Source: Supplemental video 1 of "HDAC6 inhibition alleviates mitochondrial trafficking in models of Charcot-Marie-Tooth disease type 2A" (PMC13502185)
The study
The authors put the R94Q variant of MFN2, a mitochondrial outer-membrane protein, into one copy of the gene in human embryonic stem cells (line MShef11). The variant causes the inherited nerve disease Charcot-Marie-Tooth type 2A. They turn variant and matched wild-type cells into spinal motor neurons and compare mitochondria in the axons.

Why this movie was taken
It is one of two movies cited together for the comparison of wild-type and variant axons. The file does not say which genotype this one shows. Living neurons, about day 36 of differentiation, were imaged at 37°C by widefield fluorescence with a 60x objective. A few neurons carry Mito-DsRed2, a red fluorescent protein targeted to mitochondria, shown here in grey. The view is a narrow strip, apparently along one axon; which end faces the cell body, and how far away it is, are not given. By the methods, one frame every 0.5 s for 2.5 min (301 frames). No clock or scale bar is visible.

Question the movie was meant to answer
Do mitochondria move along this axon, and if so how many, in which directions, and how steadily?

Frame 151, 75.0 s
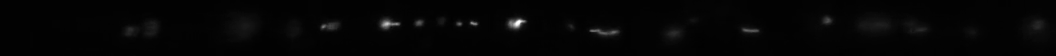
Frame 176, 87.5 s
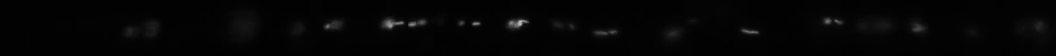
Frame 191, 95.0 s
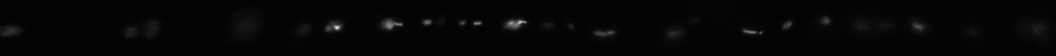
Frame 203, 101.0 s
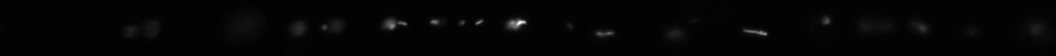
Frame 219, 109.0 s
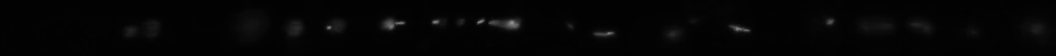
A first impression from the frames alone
The resident may exchange mitochondria first-in, first-out: the newcomer stays as a tail while another unit leaves the front. Seen: a unit arrives by ~72.5 s and a sharp tail is then present on the arrival side. A hazy unit leaves the opposite side at ~81 s, yet the tail persists to ~102 s. Another unit arrives at ~98-101 s, the tail brightens and draws in, and a unit leaves the front at ~109-111 s. Inference: the departing unit need not be the latest arrival, so some apparent long runs may be relays in which an arrival precedes release of an earlier occupant. This questions the single-traveller identity given in the summary across 72-81 s. Only two cycles are seen, so release triggered by arrival is speculation.

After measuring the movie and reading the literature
Travelling mitochondria pause at a resident, identity unresolved
In two of two long stops in one axon, a travelling mitochondrion joined a larger resident cluster and about 8 seconds later one of similar brightness left the other side; the "tail" read as the newcomer does not behave like a newcomer left behind, but which mitochondrion left could not be settled.

The decisive test, following a marked mitochondrion through the resident, cannot be made with one colour, and one of my own measurements goes against the reading I favour. In 2 of 2 long stops, a mitochondrion moving left meets a larger, blurred resident, and about 8 s later a unit leaves the far side. That much is seen. Which mitochondrion leaves is inferred.

The proposal was that the newcomer stays as a sharp tail while an earlier unit leaves. This form is supported in 0 of 2 cycles. Before cycle 1 the resident already has a tip on that side, from about frame 86, and it extends at frames 139-140 while the newcomer is still separate. It then shortens and lengthens with no unit docking. In cycle 2 the tail is gone once the unit has left.

I tested the balance of brightness on the arrival half against event-free stretches of the same cluster. In cycle 1 it rises from 16.5k to 21.8k and returns to 16.5k; a newcomer left there should have kept it about 4k higher, beyond the event-free range. Two of two quick crossings also return near to baseline. In cycle 2 it ends 3.5k lower, beyond that range, and the body gains 1.9k. This may mean that an earlier tail unit left while the newcomer settled, or that the tail folded in or lost focus. The whole cluster also lost more than the event-free range in both cycles.

Flux carried by travellers is alike before and after in 4 of 4 crossings. It tends to be higher on exit in all four, controls included, so it is biased, and two travellers are indistinguishable.

Arrival does not reliably trigger release: two units merged by about frame 120 with none released for at least 19 s, and in video 2 the one arrival had no release for about 65 s. The resident near x=605 is ambiguous: two in, two out.

The paper's text, as far as read, measures motility and pausing from restitched tracks and does not discuss exchange. Figure 4 was requested but unavailable. Encounters in which movers fuse with and divide from residents are known in fly axons (PMC4705540).

Verdict, for this one axon: pausing and passing on about 50%, brief fusion with mixing about 30%, an earlier occupant leaving in at least one cycle about 18%, focus or overlap alone about 2%. The events are ordinary; the queue is not supported and not excluded.

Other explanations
1. Transient fusion then fission, with partial mixing: about 30%. For: objects look continuous during dwell; net losses from the cluster. Against: nothing direct; one colour below the resolution limit cannot separate it from overlap. Untested.
2. An earlier occupant leaves in at least one of the two cycles (exchange or relay): about 18%. For: cycle 2 balance; the cluster already held two units that had merged from the left by about frame 120. Against: cycle 1 near half returns to baseline; similar flux in and out. The specific form proposed, newcomer kept as the tail, is supported in 0 of 2 cycles.
3. Focus or overlap of two axons as the whole cause: about 2%. It alters sharpness and zone flux but not the separate moving objects.

Separate claim, release triggered by arrival: not supported, under 5%. Two units merged from the left by about frame 120 with no release until about 158 (at least 19 s). In video 2, 1 of 1 arrival had no release for about 65 s. The resident near x=605 shows two arrivals (about frames 110 and 115) and two releases (about 129 and 162); the counts balance, so it does not speak against exchange. An edge change at 124-127 could be a further arrival, so its delay before 162 is 17-23 s.

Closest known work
Nearest: PMC4705540 (opened, passages). Drosophila larval axons; moving and stationary mitochondria regularly fuse, divide, or do both in one encounter, with size change; bleached residents recover abruptly as a mover passes. Same: mover meets resident, one leaves. Differs: fly, slower sampling, bleaching test, no order of exit. Left as new here: only two timed ~8 s stops in one human axon.
PMC8216566 (opened, passages): models replacement of residents by movers ("Changing of the Guard") against transient fusion ("Space Station"). Theory; stopping and restarting are independent.
PMC3368829 (opened, passages): spinal motor neurons, photoconverted mitoKaede; a motile mitochondrion fuses with a stationary one. No ordered release.
PMC6579510 (abstract only, a check, not opened): after a pause mitochondria mostly keep their direction.
PMC13131547 (abstract only, checks, not opened): model of collisions and jams.

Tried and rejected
Near-half balance as proof of pass-through: holds in 1 of 2 cycles, so dropped as proof. Flux as an identity label: separates only the brightest and dimmest of four. Resident near 605 as evidence against triggered release: dropped, two in and two out. Shuffled arrival-departure times: two cycles only, not run. Video 2 as a replicate: no arrival-then-departure cycle at a resident comparable to these. Genotype of either file: not stated.

